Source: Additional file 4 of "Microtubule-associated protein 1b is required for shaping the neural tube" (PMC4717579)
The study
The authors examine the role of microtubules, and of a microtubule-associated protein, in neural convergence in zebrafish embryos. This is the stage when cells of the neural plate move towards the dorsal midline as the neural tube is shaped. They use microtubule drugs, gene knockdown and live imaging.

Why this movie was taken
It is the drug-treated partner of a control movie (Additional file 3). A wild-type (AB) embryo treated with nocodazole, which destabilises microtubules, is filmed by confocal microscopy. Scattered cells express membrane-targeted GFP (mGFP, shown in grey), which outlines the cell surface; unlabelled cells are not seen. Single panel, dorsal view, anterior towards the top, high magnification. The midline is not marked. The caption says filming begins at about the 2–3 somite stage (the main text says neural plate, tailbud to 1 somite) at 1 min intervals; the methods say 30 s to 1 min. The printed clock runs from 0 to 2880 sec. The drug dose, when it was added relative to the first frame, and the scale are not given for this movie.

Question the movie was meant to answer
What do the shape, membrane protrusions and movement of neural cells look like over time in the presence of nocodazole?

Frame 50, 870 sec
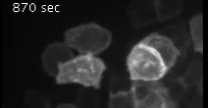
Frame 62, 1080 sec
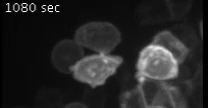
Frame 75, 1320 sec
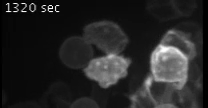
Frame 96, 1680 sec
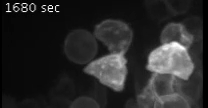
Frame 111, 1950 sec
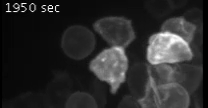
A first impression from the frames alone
One cortical site blebs repeatedly, with a bright line left at the bleb base. Seen: rounded bulges return at the same corner at about 1230, 1470, 1560, 1620, 1710, 1800 and 1890 sec. Several have a bright line across the base and most are absorbed within 30-60 sec. Established: blebs form when membrane detaches from cortex, retract as cortex reassembles, and increase when microtubule loss activates RhoA through GEF-H1. Inference: repeated use of one corner suggests a weak cortical spot or local myosin hotspot, perhaps where the contact with the dim partner ends, and so residual polarity. Other sites also bleb, and 30 sec sampling could hide faster cycles or create an apparent interval.

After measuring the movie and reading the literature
One cell bulges repeatedly, at several corners
In a zebrafish embryo treated with a microtubule drug, one neural cell pushes out brief rounded bulges at the same corner about seven times in fifteen minutes, but an opposite corner does so just as often, so no special site is shown.

The tests most needed here come out against the claim or cannot be run. The central bright cell does bulge repeatedly at its anterior-left corner, and every time the first reader listed is visible in distinct images. But when one bulge seen in consecutive images is counted once, there are 17 episodes between 1200 and 2130 s: 7 at that corner, 7 at the posterior-right corner and 3 on the left side. Clustering is not significant (p=0.23; 0.07-0.44 across thresholds), nor over the rest of the movie (p=0.18-0.42). An earlier p of about 0.01 came from counting long bulges twice in a window picked by eye. A second treated cell shows no preferred site. A 90 s rhythm is not established.

I also tested whether bulges gather beside contacts, my own earlier explanation. They do not measurably: 35% within 20 degrees of unscorable, mostly contacting, perimeter, against 41% expected. Fourteen of 36 directions are unscorable, so this is a weak negative.

What is seen is rounded, short-lived bulging, with a dim bulge and bright inner line in 5 of 8 profiles; in 3 the bulge is as bright as the body. Blebbing is the likeliest reading, about 80%, but only membrane is labelled and 30 s sampling does not resolve growth. Cause is untested. Pulse area was 0.60% of cell area per frame in this cell, 0.18% in the second treated cell and 0.14-0.25% in one control cell, so it does not separate drug from control. The counts concern two treated cells and one control cell, and no wider group.

The paper calls protrusions in nocodazole 'randomized' and cites this movie. It plots protrusion angles for control and map1b-depleted cells, not for nocodazole (Fig. 8c). Fig. 3, Fig. 5 and Fig. S2 show no bleb data. My count does not contradict 'randomized'.

Nocodazole-induced blebbing with lost direction is known in T cells, and raised bleb rates in leukocytes. Preferred bleb regions are known in zebrafish germ cells. What remains is one neural cell in an embryo showing a familiar behaviour, with no proven special site. Deciding more needs many cells in treated and vehicle embryos, fast imaging, and actin and myosin reporters.

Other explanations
1) Persistent weak cortical patch or myosin hotspot (first reader). FOR: 7 episodes at one corner in 15 min. AGAINST: 7 at the opposite corner, clustering p=0.07-0.44 after merging, no reporter. About 10%.
2) Contact-edge geometry favours corners. FOR: bulges by eye lie beside flat contacts. AGAINST: tested and not supported; 35% of episodes fall within 20 deg of unscorable (mostly contact) perimeter against 41% expected, p=0.77. Much of that perimeter is unscorable and unlabelled neighbours are unseen, so it is not excluded. About 15%.
3) Actin-rich lobes rather than blebs. FOR: bulge as bright as body in 3 of 8 profiles; wider lobes at 1560-1740 s. AGAINST: dim bulge and inner line in 5 of 8. About 15-20%, a separate question from site choice.
4) Normal shape fluctuation, not the drug. FOR: control pulse area overlaps the second treated cell; untreated neural plate cells oscillate in surface area. AGAINST: the bright cell is 2-4 times higher. About 40%.
5) Dying or stressed cell. FOR: drug treatment, rounding. AGAINST: still intact and bulging at 2880 s. About 10%; viability not measured.
6) Artefact of duplicates, focus, drift, saturation or compression. AGAINST: local bulges in distinct images; region-mean intensities show only weak lag-90 s autocorrelation, 0.15-0.26. That control is weak for timing, as the cleaner edge signal is itself only 0.26-0.30. Under 5% for the bulges.

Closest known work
Nearest opened: PMC2808253 (passages). Nocodazole makes T cells extend blebbing protrusions and turn often; ROCK inhibition reduces it. Same drug and loss of direction; cultured T cells, not embryo tissue. What is left as new: one zebrafish neural cell doing something similar, with drug cause untested.
PMC4552846 (passages): nocodazole raises leukocyte blebs to 4.9 per 5 min from 0.4.
PMC7588466 (passages): zebrafish germ cells have a bleb-prone region set by actomyosin and E-cadherin, and angles between consecutive blebs are plotted; the nearest for site choice. Different cell, no drug; our cell shows no proven preferred site.
PMC2994655 (passages): weaker membrane-cortex attachment raises blebbing in zebrafish mesendoderm.
PMC12509490 (passages): untreated zebrafish neural plate cells oscillate in surface area, mostly 2-3 min.
PMC7265309 (passages): nocodazole-treated dendritic cells change direction often.
Listing only: PMC5532237 (geometry predicts bleb sites in Dictyostelium), PMC7339229 (GEF-H1/Rho/ROCK blebbing in endothelium).

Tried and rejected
One-site preference: p about 0.01 on raw detections, gone when repeated samples of one bulge are merged. My earlier contact-edge explanation: tested, not supported (p=0.77), withdrawn as best explanation. My earlier 'about nine episodes' was a miscount; it is 7. Period near 90 s: not significant with cleaner edges. Sector counts from leaking masks discarded. First control masks failed, repeated with correct masks. Site preference in the second treated cell: none. Could not be run: vehicle control, pre-drug baseline, actin/myosin/ERM reporters, 1-2 s imaging, midline angle (midline not marked), further treated embryos.

